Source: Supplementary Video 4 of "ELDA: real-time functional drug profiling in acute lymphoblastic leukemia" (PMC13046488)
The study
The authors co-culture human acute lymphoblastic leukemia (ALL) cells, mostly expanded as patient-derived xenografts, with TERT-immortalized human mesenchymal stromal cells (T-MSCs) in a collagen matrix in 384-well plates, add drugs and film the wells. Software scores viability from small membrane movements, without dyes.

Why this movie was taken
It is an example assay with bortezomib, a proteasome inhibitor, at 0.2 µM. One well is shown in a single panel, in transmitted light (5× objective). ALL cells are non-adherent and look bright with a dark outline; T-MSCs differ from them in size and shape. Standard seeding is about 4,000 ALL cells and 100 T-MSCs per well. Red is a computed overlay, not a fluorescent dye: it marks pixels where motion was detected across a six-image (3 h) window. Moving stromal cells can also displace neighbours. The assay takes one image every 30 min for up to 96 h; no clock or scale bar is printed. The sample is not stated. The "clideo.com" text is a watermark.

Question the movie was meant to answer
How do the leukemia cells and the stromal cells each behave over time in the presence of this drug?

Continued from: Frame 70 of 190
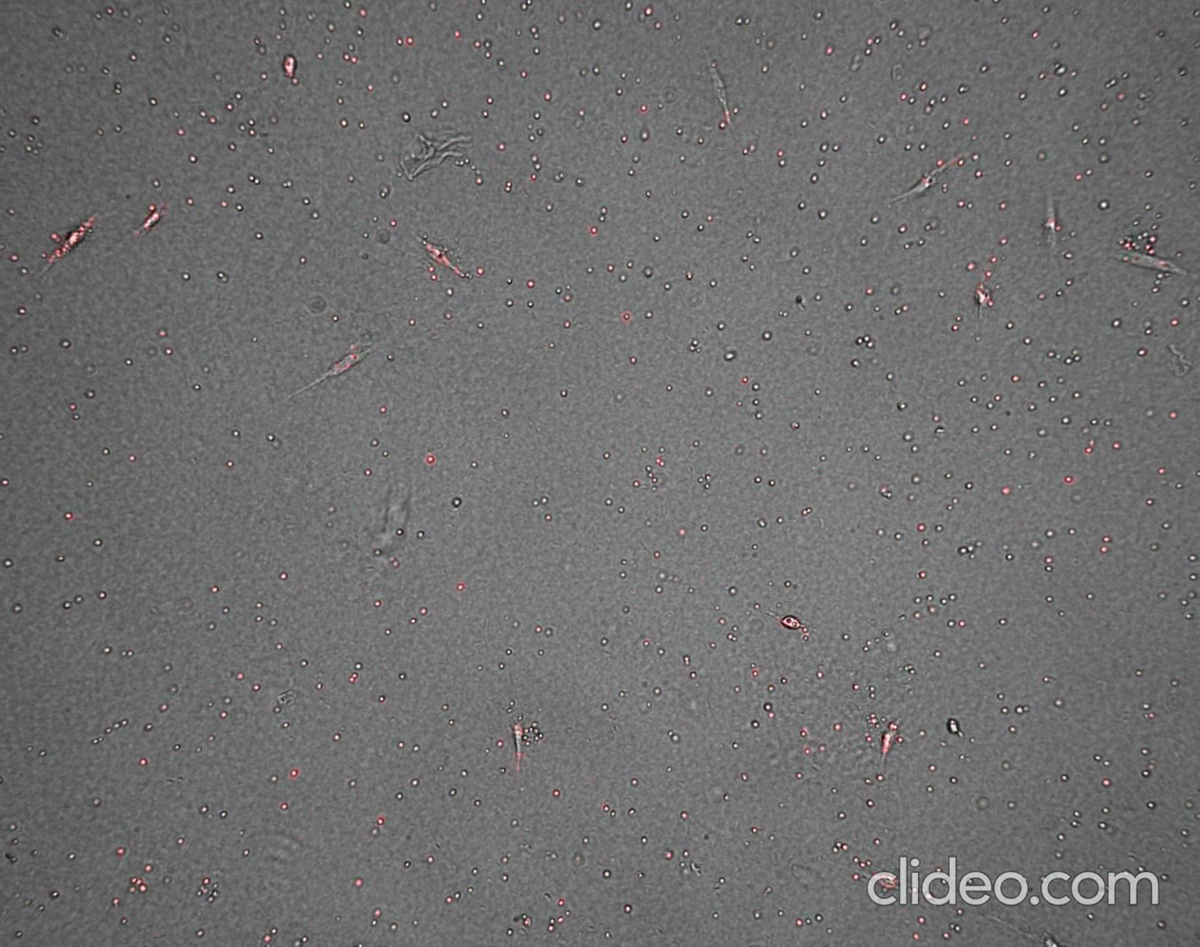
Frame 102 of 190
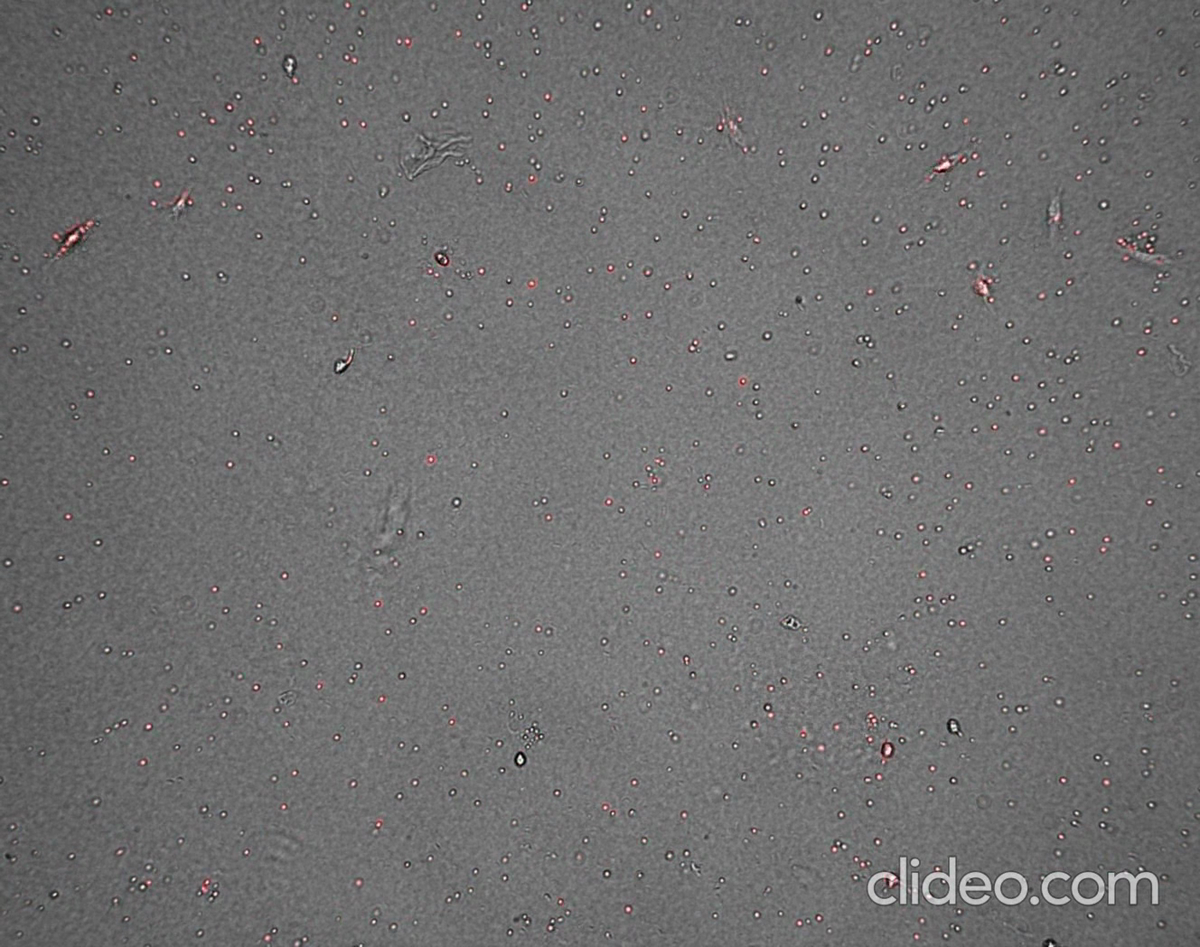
Stromal collapse has spread, so bortezomib's probable toxicity now reaches much of the T-MSC population, though cell by cell. Four more T-MSCs that were extended have contracted into dense, refractile bodies over about 12 h: two left of centre, including the one I reported lengthening, and two in the lower part of the field. The lower-centre cell has already lost its motion signal, while the lower-right one still carries it, so contraction probably precedes mechanical arrest. The lower-right spindle that collapsed earlier is now shrunken, granular and unmarked, with no daughters, which favours apoptotic breakdown over mitotic rounding. The upper-left body that condensed with it stays dense and is now unmarked.

Staggered timing probably reflects differences in how much proteotoxic stress each cell tolerates. A second, small T-MSC at the upper left contracted briefly at about 36 h but respread within about 2 h and moved on, so compactness alone does not mean death. Other survivors persist at the far left and upper right, where one spindle shortened only in the last few images; that could still be ordinary retraction.

Most blasts remain fixed and unmarked. Scattered motion signal away from stroma persists, but mostly on cells that have not moved, so survival there is uncertain.

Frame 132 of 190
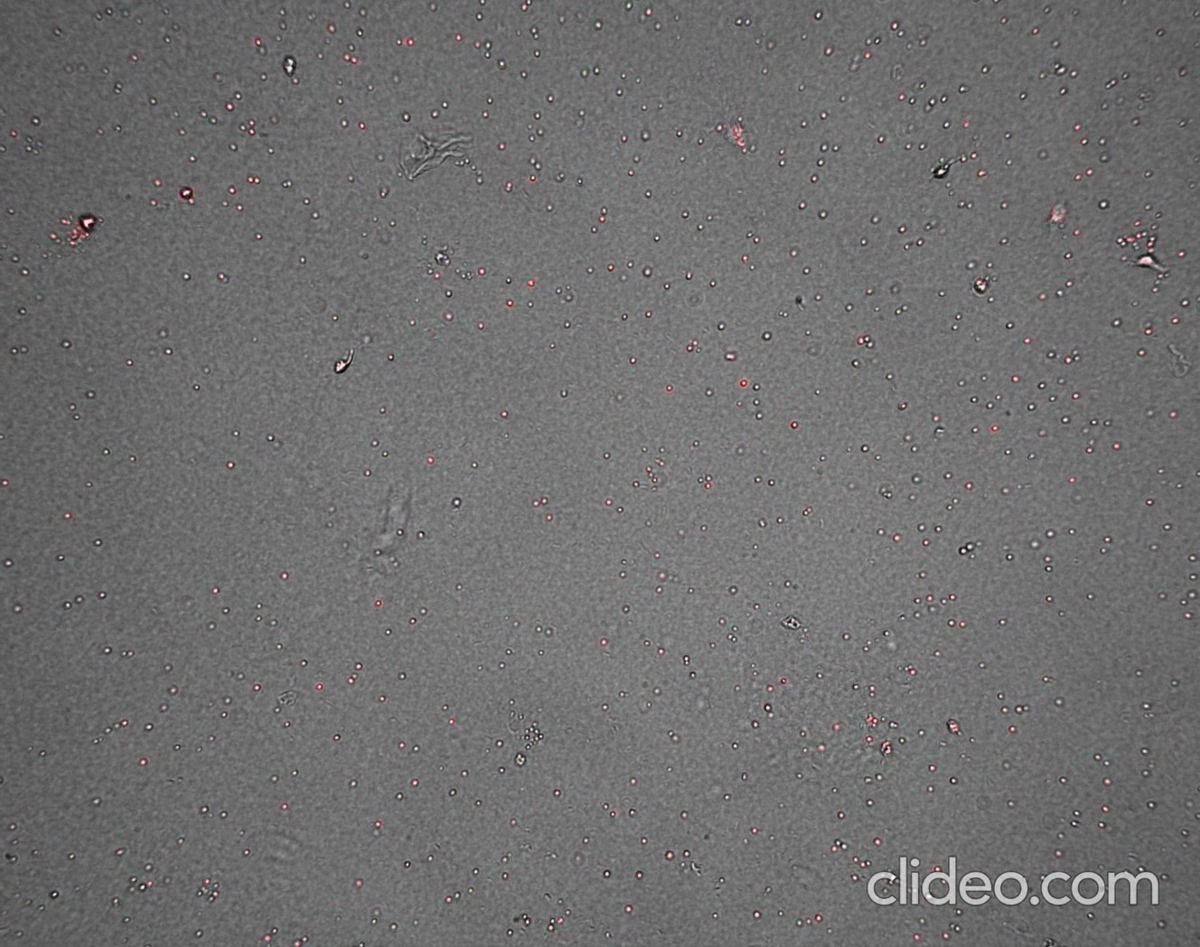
Nearly every remaining T-MSC has now contracted, so stromal failure is close to complete across this field, about 15 h after the last note if each frame is one image. The far-left spindle and the small upper-left T-MSC have become dense, rounded bodies, so the latter's respreading was only temporary. At the upper right, two neighbours have gone: the spindle is dense and unmarked with a thin residual process, so its earlier shortening was the start of collapse, and the blast-laden cell below it rounded into a ball at about 56 h and is now granular and nearly still. The far-right cell has pulled in to a compact body, and two upper T-MSCs are blunter but still carry motion signal.

Earlier casualties show the next stage. One left-of-centre body has become granular and the lower-centre one has faded. In the lower right, the oval that formed first and then its neighbour lost their dense look near the end of the interval, each within about one imaging step. This sequence fits apoptotic contraction followed by secondary necrosis, when leaky membranes let cell contents escape and refractility falls.

Most blasts remain fixed. Marked blasts around collapsing T-MSCs may simply be pulled, so they are weak evidence of survival.

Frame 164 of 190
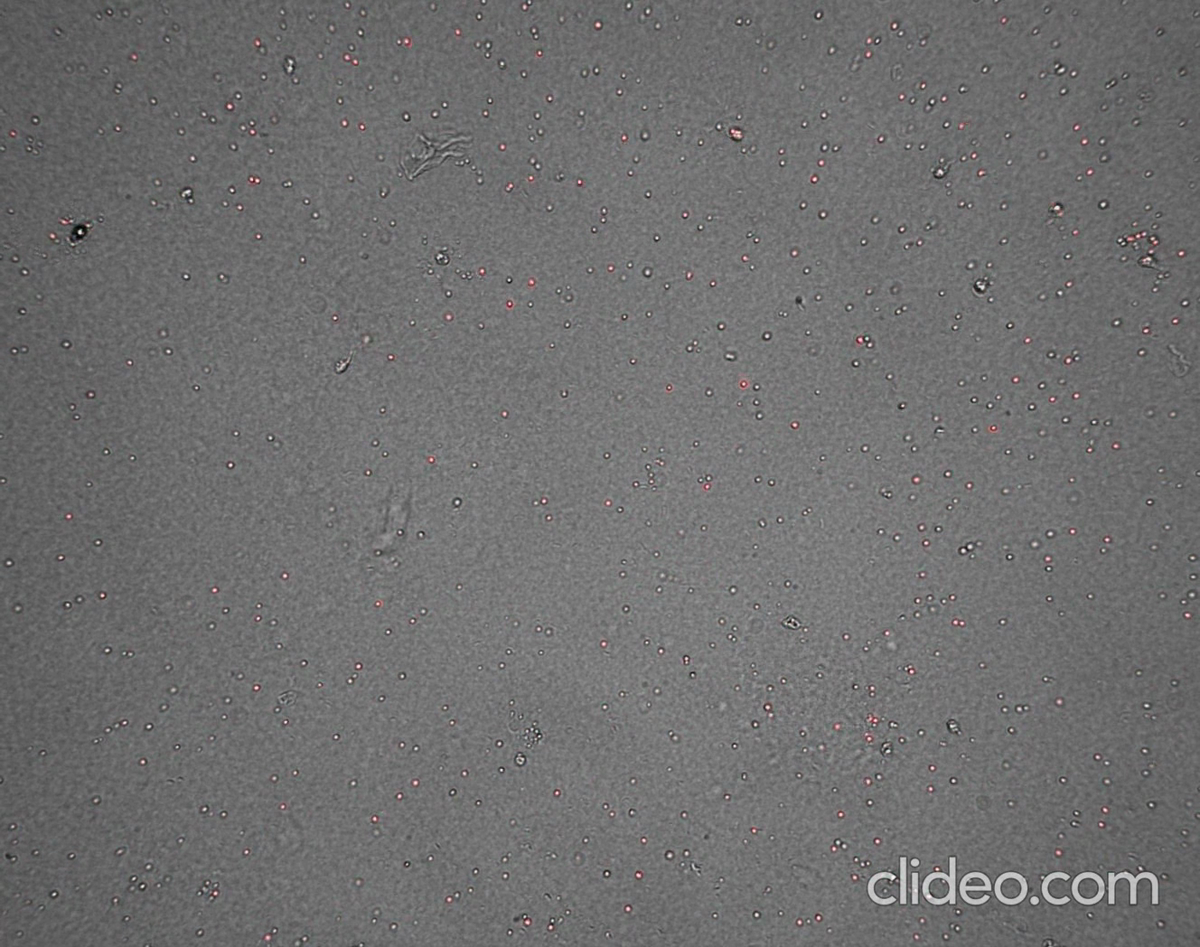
The last active T-MSCs are now collapsing, and bodies that had already contracted are losing their contents, so stromal death looks essentially complete in this field, about 16 h on if each frame is one image. The upper-right T-MSC that was merely blunted condensed into a dense, refractile ball, stayed so for about 12 h, then lost that density within about one imaging step, leaving a small granular remnant. So abrupt a change fits membrane rupture, probably secondary necrosis after apoptosis, better than gradual shrinkage. The far-right, small upper-left and left-of-centre bodies have also lost refractility. The top T-MSC condensed at about 69 h and has dulled over the last few images, although motion signal still covers it. The far-left body is still dense, but its motion signal has faded.

Most blasts remain fixed and unmarked. The excess of marked blasts beside T-MSCs has largely gone, to about a quarter against a sixth elsewhere, as expected if living stroma had been moving or protecting them. Several isolated blasts keep the same positions and still show motion where no stromal cell can pull them. They may be non-migrating survivors, but corpses wobbling in loose gel could look the same.

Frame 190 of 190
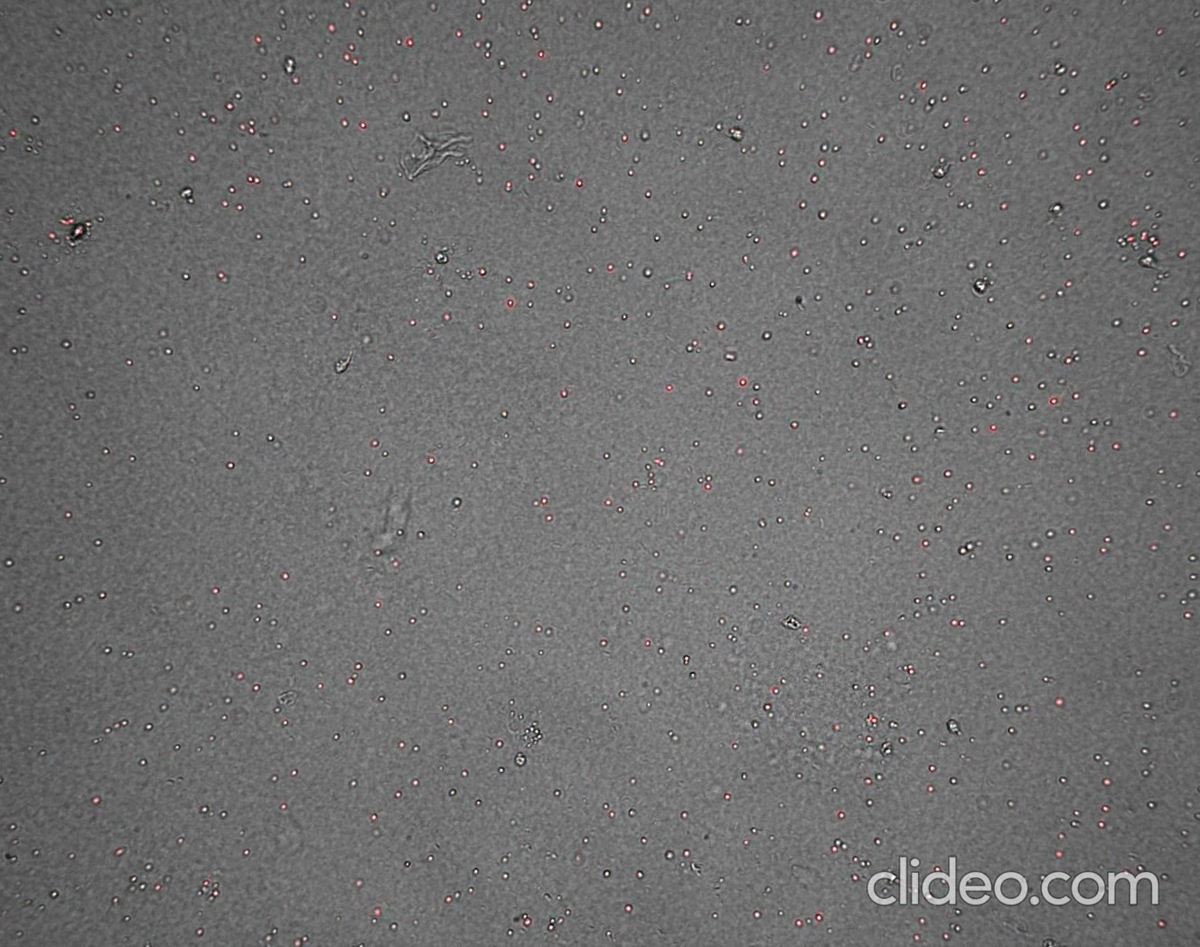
The culture ends with no T-MSC still extended or migrating, about 95 h in if each frame is one image, which matches the assay's stated length. The top T-MSC, compact and marked at the last note, has lost its motion signal and much of its refractility. The far-left body is still dense, but motion signal returned to it about 8 h before the end and its interior then turned patchy. This probably reports slow internal disintegration, perhaps early membrane leakage, rather than recovery.

Blasts hold their positions, and nearly four fifths are unmarked. About two thirds of the marked ones already carried rings at the last note, far more than scattered detection noise would give; the rest are new, and some earlier rings have gone. Dead cells do not revive, so the changing rings probably report wobble. The lasting ones fit either a few sluggish survivors or loosely held corpses, since these bodies tremble by only a small fraction of a cell diameter and do not crawl. A strongly ringed blast right of centre is one of the better candidates for survival.

Overall, leukemic arrest preceded staggered stromal collapse, consistent with bortezomib toxicity to both, though no untreated well is shown.

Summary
Leukemic blasts and their stromal support cells both lost activity under bortezomib, the blasts first. Times assume one image per 30 min. For the first 5 h, about 80% of blasts carried motion signal and many crawled, while T-MSCs cycled between protrusion and retraction. About half of the blasts were marked at 10 h and about a quarter at 18.5 h (frame 38), most now still and often smaller, whereas T-MSCs stayed extended and mobile. T-MSCs then contracted one by one: the first at about 26 h (frame 53), two more at 33 h, four more by 48 h, and nearly all by 65.5 h (frame 132). The dense bodies later turned granular or faded, often abruptly, and none extended or migrated at 94.5 h (frame 190). Proteasome blockade is known to cause proteotoxic stress and can induce NOXA, which could explain both deaths. The movie shows arrest and contraction, not the pathway. Most blasts stayed where they stopped, probably as corpses held by the collagen.

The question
The blasts stop first, mostly between about 5 and 15 h. T-MSCs keep migrating and remodelling for roughly a day or more, then collapse at staggered times (frames 53–139) until none is extended at frame 190. In the paper's idarubicin well, blasts also fall silent, more slowly (half by about 26 h), yet several T-MSCs remain extended to the end and only some round up. In its example of a viable well, more than half of the blasts are still marked at the end. So neither assay conditions nor blast death alone obviously kills the stroma, which agrees with the authors' listing of bortezomib as toxic to T-MSCs at this dose. Those wells may hold other samples, and a matched untreated well is not shown. Whether any blast survives is open: rings beside moving T-MSCs may be passive, and the lasting rings on isolated blasts mark small tremors without crawling.

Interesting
First, T-MSCs die in two steps separated by a long, variable gap. Each condenses, then loses refractility 6 to 38 h later, often within one image. The far-left cell rounds at about 55 h, loses most motion signal by 78 h, then regains some at 86.5 h while its interior turns patchy. That return probably reports disintegration, so motion need not mean life. I am confident of the timing, less of the cause; caspase-3/7 and membrane-leak dyes would separate apoptosis from rupture.

Second, residual blast motion clings to living stroma. At frame 38, about 68% of bodies beside T-MSCs are marked against 18% far away; by frame 164, after stromal collapse, it is 27% against 17%. Around frame 5, a group of about fifteen blasts was also uncovered as one T-MSC moved off. Stromal contact might delay death, or T-MSCs might jostle dead blasts. Confidence in protection is low; nuclear labels, a viability dye, and CXCR4 or VLA-4 blockade would test it.

Third, T-MSCs collapse over more than 40 h despite sharing one well, and one contracted and respread before its final collapse. This could reflect differing proteasome reserve or cell-cycle state. I am confident of the spread, not the source; proteasome-activity and cell-cycle reporters, with an untreated control, could predict each cell's collapse time.

